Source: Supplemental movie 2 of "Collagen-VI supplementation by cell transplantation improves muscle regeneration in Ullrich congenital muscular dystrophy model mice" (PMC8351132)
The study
The authors ask how collagen VI (COL6) made by mesenchymal stromal cells affects muscle cells. They take muscle satellite cells (MuSCs) from Col6a1-knockout mice, a model of the disease, and culture them with human stromal cells that do or do not make COL6.

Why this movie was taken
It belongs to a pair of live recordings of co-cultures, described in the text at day 10. Here the Col6a1-knockout mouse MuSCs, which can form myotubes, are grown with KO-iMSCs: stromal cells derived from human iPS cells in which COL6A1 was knocked out by CRISPR-Cas9. The companion movie uses healthy iMSCs. The identification rests on the file number; no label is visible in the frames. It is a single transmitted-light colour view with no fluorescent marker described; the pink tone is not a reporter. Frame interval, playback speed and scale are not given.

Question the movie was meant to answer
What spontaneous movement, if any, do the myotubes in this co-culture show over the recording?

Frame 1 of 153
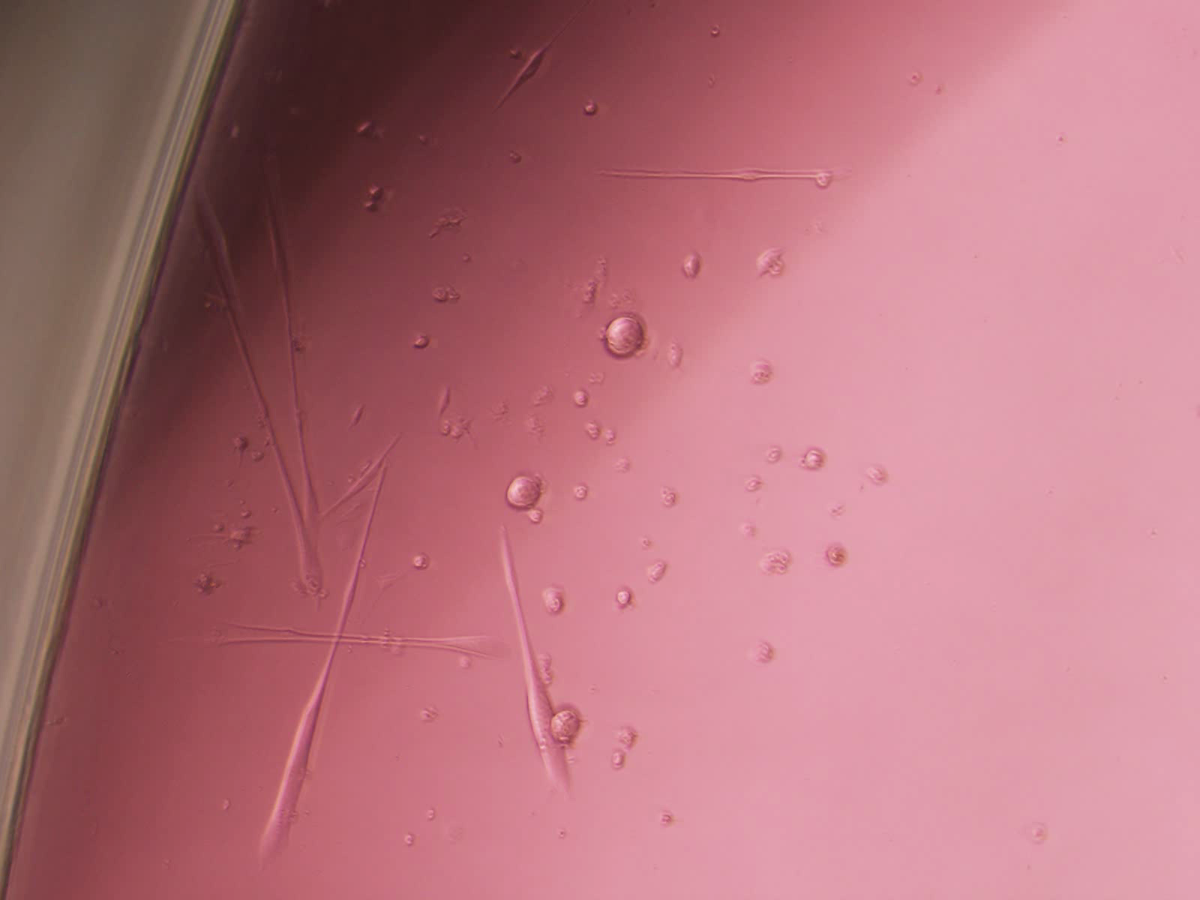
Col6a1-knockout satellite cells, the stem cells of muscle, share this well with human stromal cells that cannot make normal collagen VI, so neither partner should supply that matrix. In muscle, interstitial mesenchymal cells secrete most of the collagen VI, a microfibrillar network around the fibres that supports their adhesion, survival and regeneration. Satellite cell progeny normally exit the cell cycle, fuse into multinucleated myotubes and assemble sarcomeres. Once excitation, calcium release and sarcomeres are coupled, cultured myotubes often twitch without a nerve, each shortening against its attachments. The recording therefore tests whether the myotubes formed here have working contractile machinery.

At this moment, muscle formation looks sparse. Only a handful of long, thin, mostly unbranched cells lie near the well wall, crossing or converging at various angles rather than aligning into a sheet. Their length suggests myotubes, although nuclei and striations are not resolved, and the slenderest or shortest spindles could be stromal cells or unfused myocytes. Two have swollen, tapering bodies, perhaps where nuclei and cytoplasm gather. Many rounded bodies among them could be loosely attached, dying or unfused cells, some mere debris, and much of the surface is bare. A single frame cannot show contraction. A myotube held firmly at both ends can twitch along its middle while its tips stay put, so the cell bodies matter as much as the ends.

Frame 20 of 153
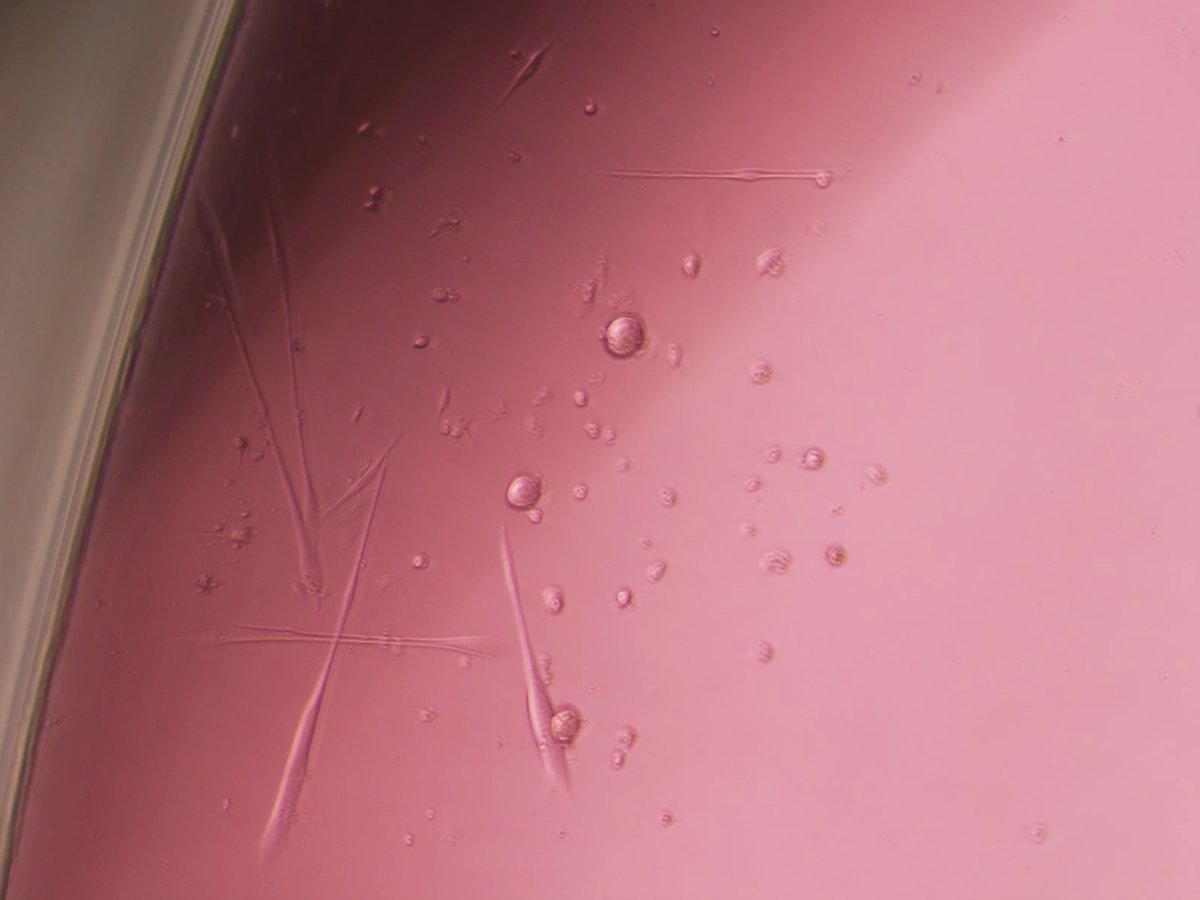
The myotube-like cells stay mechanically quiet over this stretch. Each keeps its length, bends and tip positions, including the two with swollen bodies and the pair converging near the well wall. The swollen bodies do not slide between their ends either: they hold position in every frame to within about a thousandth of a cell length. The rounded cell lying against one swollen cell is not tugged, as it probably would be if its neighbour shortened strongly.

This stillness does not tell us which step is missing. The cells may lack mature sarcomeres, may have them but not fire spontaneous action potentials or release enough calcium, or may simply be between twitches. Shortening too small to resolve against firm attachments could also escape notice. Nor can the quiet be assigned to the missing collagen VI from this culture alone; that needs comparison with healthy stromal cells. The unchanged spindle shapes do show that the cells remain anchored over this interval, without detaching or retracting.

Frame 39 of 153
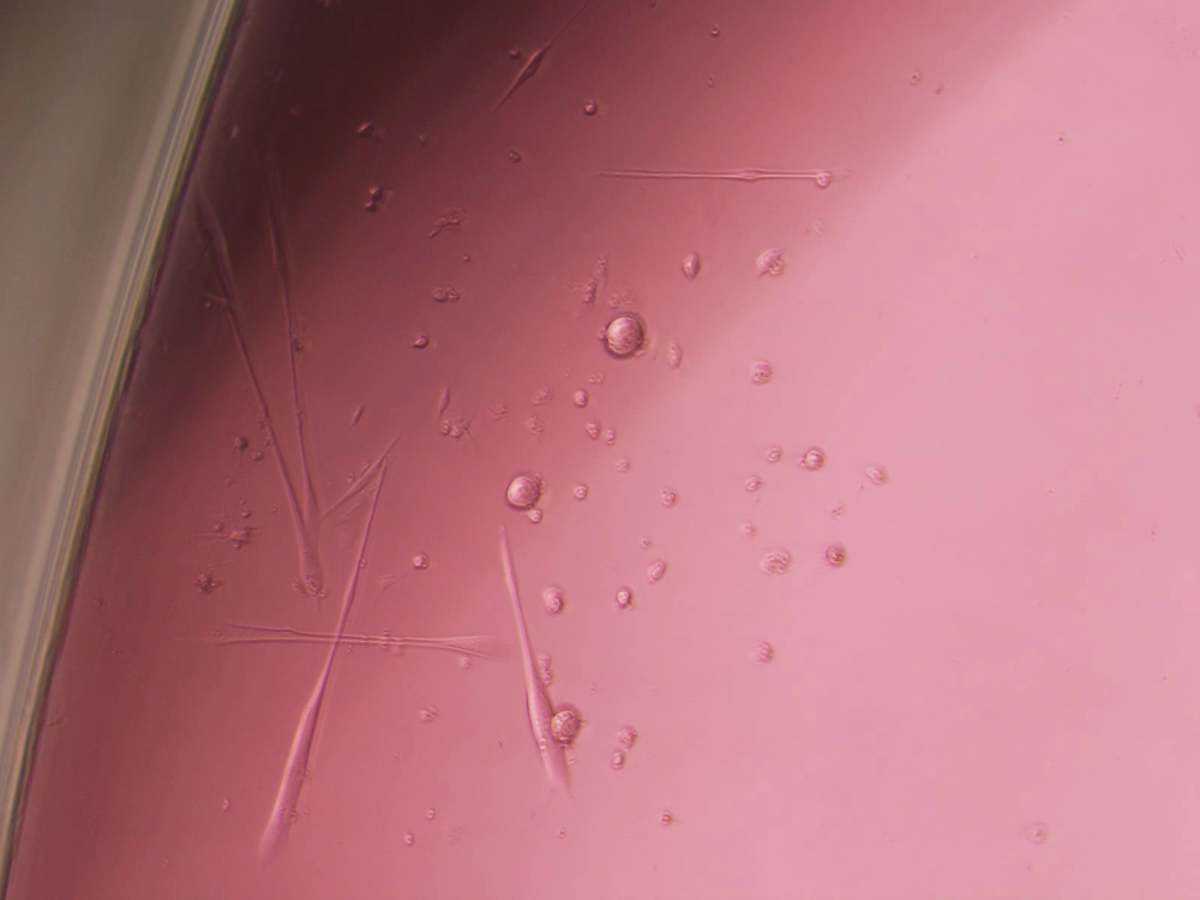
The myotube-like cells remain mechanically quiet: none shortens, bends or shifts its tips in any frame of this stretch, and the pair converging near the well wall keeps the same angle and spacing. The cells that cross or touch are not displaced by one another either, so no pull is visibly passing between them.

This extends the quiet across about a quarter of the recording and makes frequent, strong twitching unlikely in any of these cells. In the companion recording with healthy stromal cells, a striated myotube twitches at irregular intervals and never pauses for more than about 20 frames; the cells here have already been silent for longer, provided both movies play at similar speed. Sparse myotubes would probably fire independently, so several silent cells count for more than one. Slow or rare firing remains possible because the real duration is unknown. The steady outlines also give no sign of active migration, fusion or detachment, though such processes usually take minutes to hours and may simply be too slow to register here.

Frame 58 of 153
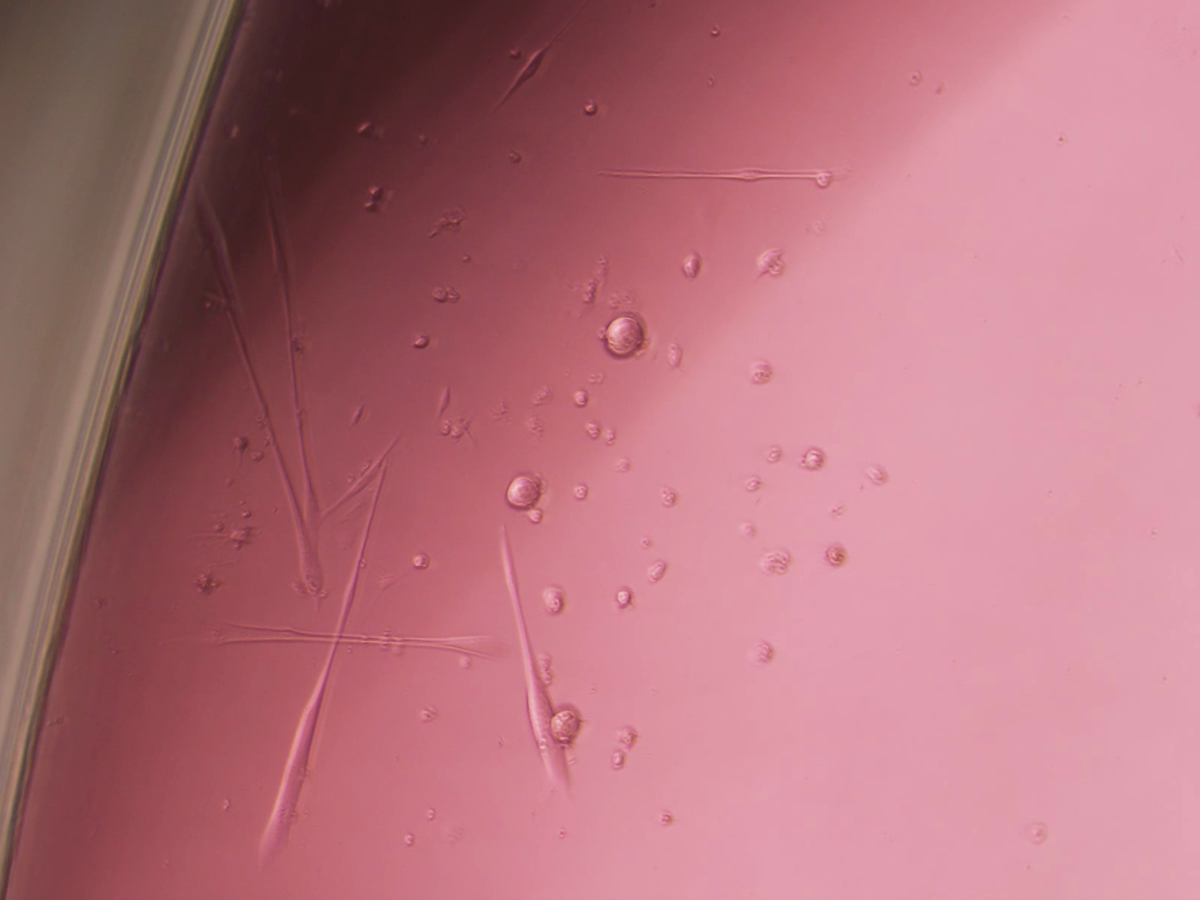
The myotube-like cells still do not contract visibly. The pair near the well wall keeps its bends and convergence, the two swollen cells keep their length and taper, and the rounded cell beside one of them stays in place.

The quiet now spans more than a third of the recording, with no sign of a repeating twitch cycle in any of these cells. No cell enters a sustained contraction either, since that would draw in its tips or shift its body. A steady contracture that began before the recording would look just as still, and the cells may equally be relaxed or holding ordinary resting tension against their attachments; stillness alone cannot separate these. Whether they lack excitation, calcium release or working sarcomeres remains open; electrical stimulation or calcium imaging would help separate these possibilities.

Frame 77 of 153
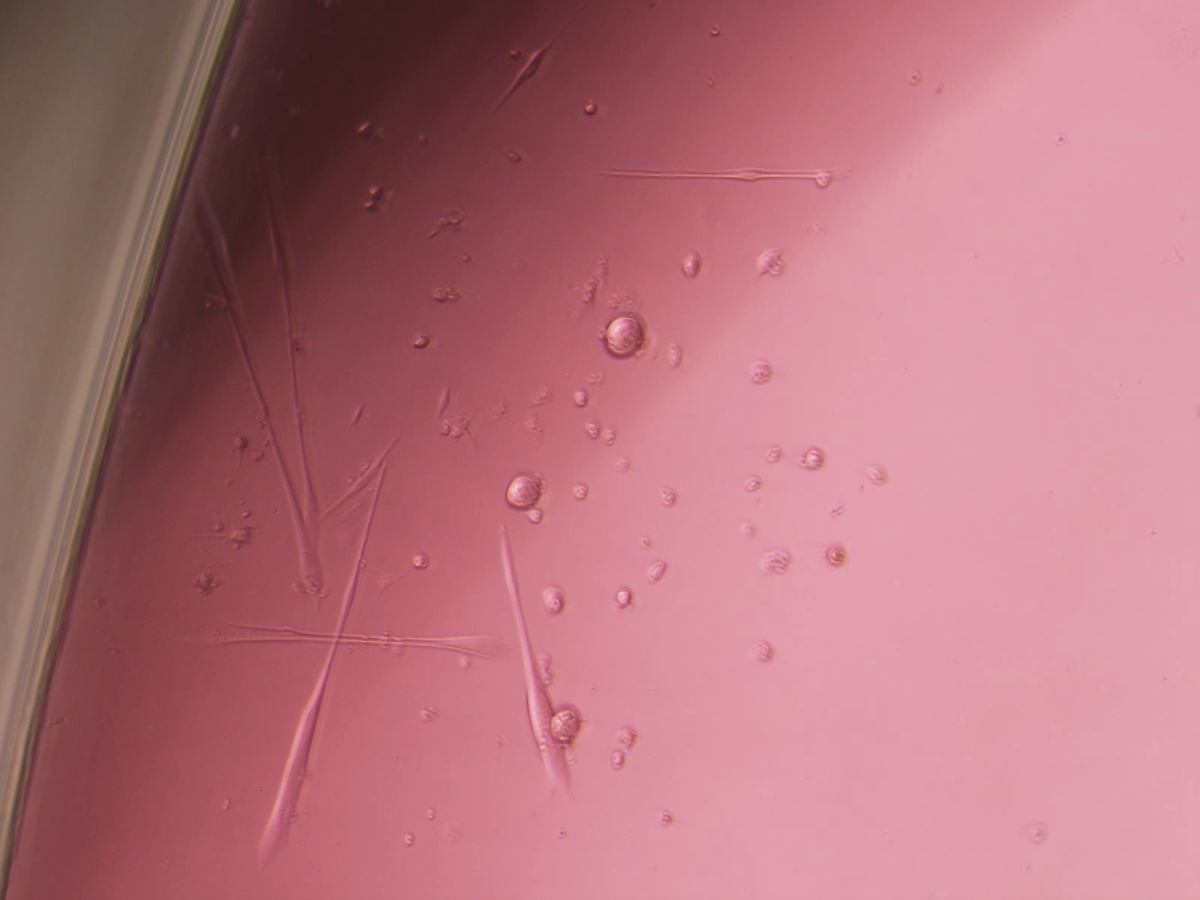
The myotube-like cells reach the midpoint of the recording without a visible contraction. The two swollen cells, the converging pair near the well wall and the thin cell stretched across one of them all keep their lengths, bends and end positions. The rounded cell against the swollen one also stays put, so its neighbour is not pulling on it with any force we can resolve.

Half the recording without a twitch in any frame strengthens the case that these cells rarely, if ever, fire and shorten spontaneously here. Their elongated form does not settle how mature they are. In other primary muscle cultures, well-organised bands appear only at about 14 days, and full excitation-contraction coupling may take almost a month [PMC6190753], so a long myotube of about ten days can be structurally formed yet unable to beat. Age alone is not a full explanation, because the companion recording with healthy stromal cells, described for the same day, already contains a striated, twitching myotube. Delayed maturation is therefore one plausible reading here, but staining for sarcomeric proteins would be needed to test it.

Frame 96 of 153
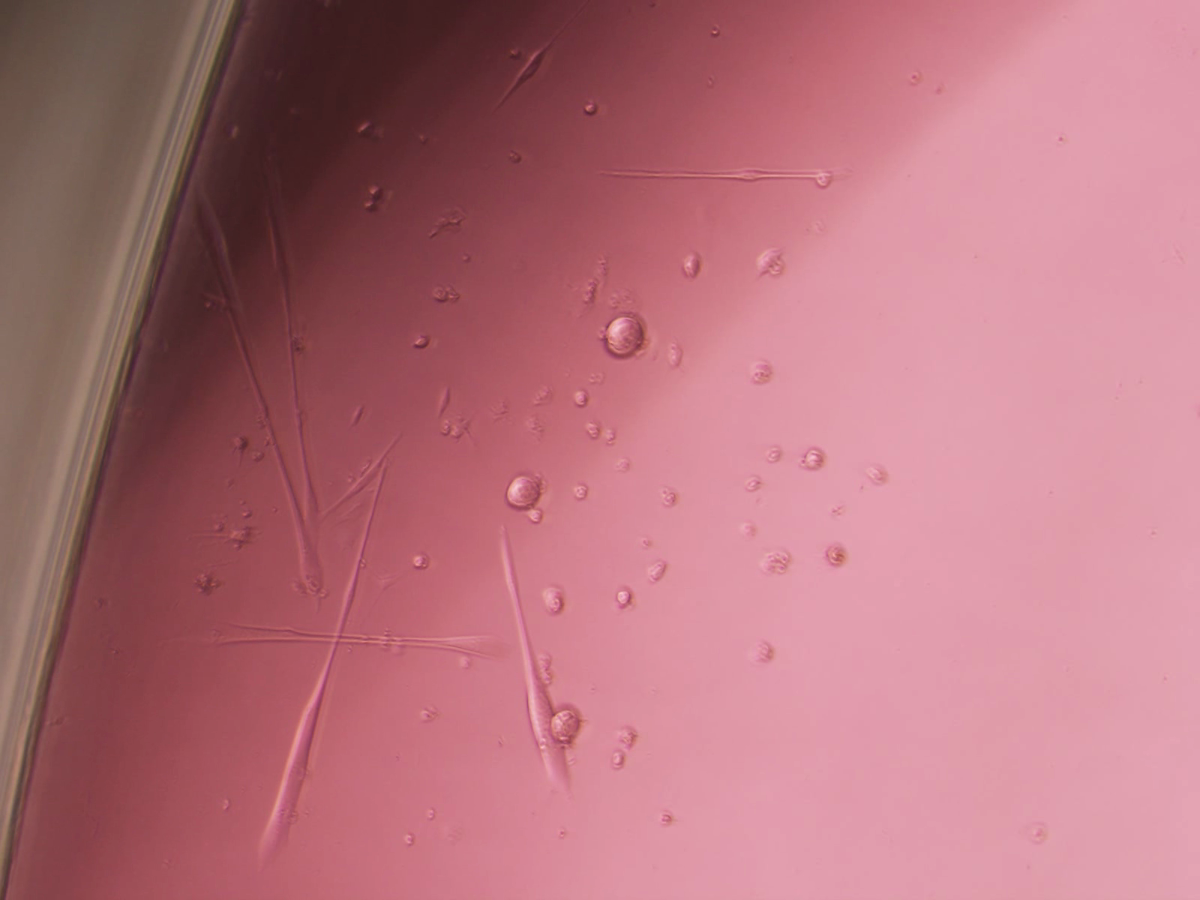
The myotube-like cells remain quiescent through nearly two thirds of the recording. The converging pair near the well wall, the two swollen cells and the thin cell crossed by one of them hold their lengths, bends and ends, and no neighbouring rounded cell is dragged along.

The stillness adds to the evidence against regular spontaneous firing but does not identify the cause. One further possibility is selection: in other cultures, vigorously twitching myotubes can tear themselves off the dish, so the few cells left here could be the less contractile ones. No cell pulls loose in this interval, and the rounded bodies cannot be identified as myotube remnants, so this remains a guess. Counting attached and floating myotubes on earlier days would help distinguish such loss from poor formation or maturation.

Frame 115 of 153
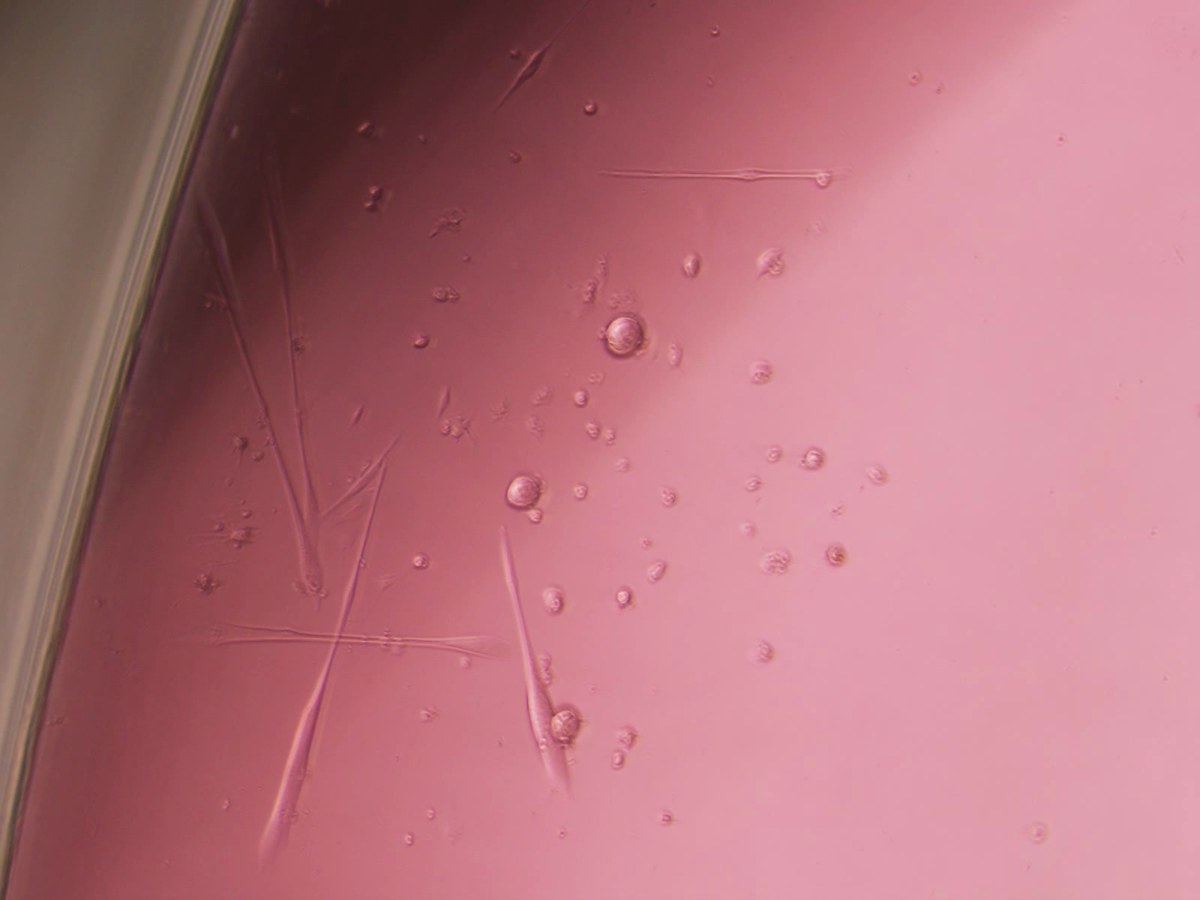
The myotube-like cells stay still through three quarters of the recording. The converging pair near the well wall, the two swollen cells and the crossing thin cells keep their lengths, bends and ends, and the rounded cell beside one swollen cell is not displaced.

The silence adds little about mechanism, but the steady shapes suggest that gross loss of attachment is not what keeps these cells from shortening visibly at this moment. Any effect of missing collagen VI could instead have come earlier, through poorer survival, fusion or maturation. In collagen VI-null mouse muscle, other work has found mitochondrial dysfunction and defective autophagy [PMC4163991], which could in principle also weaken energy supply or calcium handling, but nothing here shows whether these cells share those defects. Crowding by other aligned myotubes does not seem essential for beating: in the companion co-culture, the twitching myotube has no aligned muscle neighbours in view. It does lie on a nearly continuous layer of flat, probably stromal cells, which the muscle cells here lack.

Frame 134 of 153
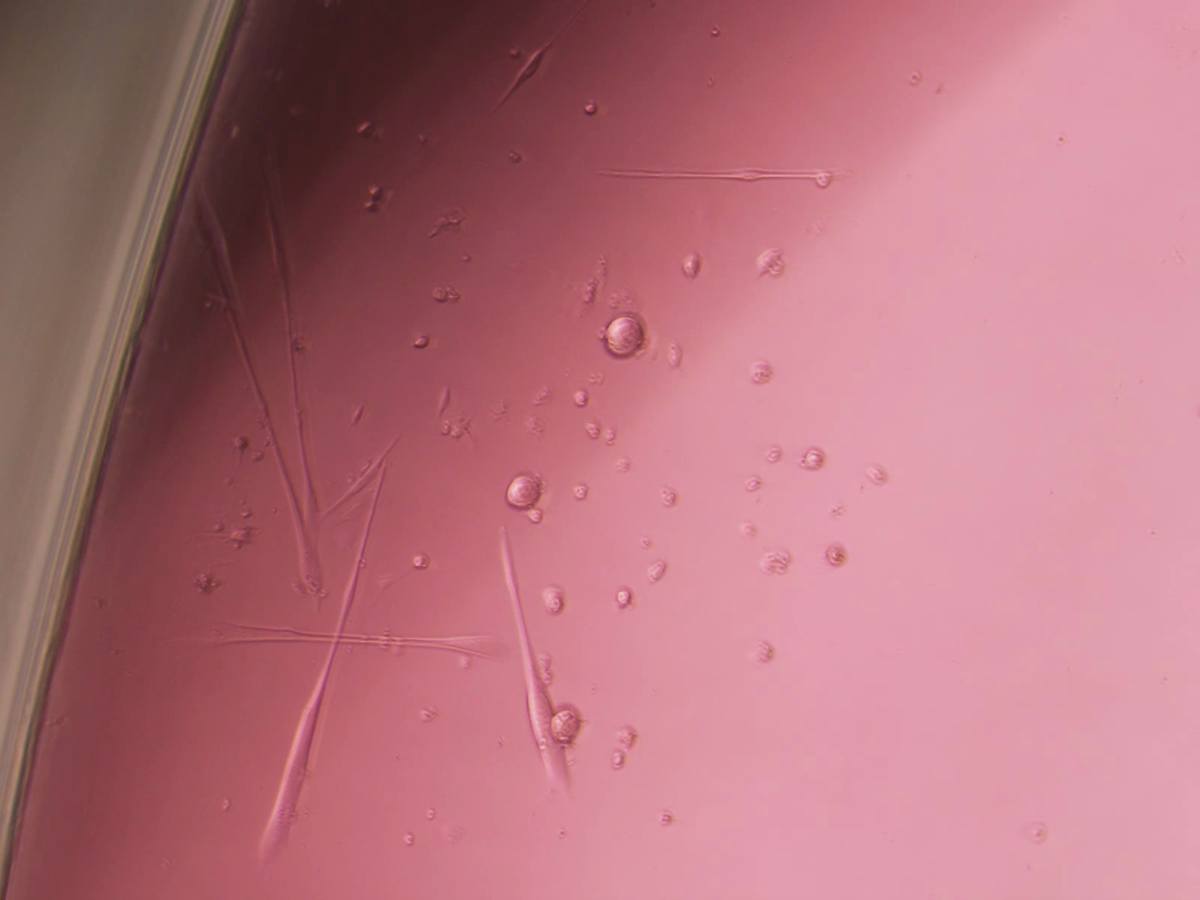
The myotube-like cells remain quiescent with only the last eighth of the recording left. The converging pair near the well wall, the short process beside them and the two swollen cells keep their ends and bends, with no shortening and recovery.

The rounded bodies also hold their positions across the bare surface, so they are probably settled on or weakly attached to the substrate rather than floating free. Their stillness does not show whether they are alive, and none spreads, elongates or joins a myotube here. If they include unfused progenitors, they could be muscle precursors that never contributed to a myotube, but a viability dye and a myogenic marker would be needed to tell. The absence of visible muscle activity in this field may thus reflect few myotubes as well as quiet ones.

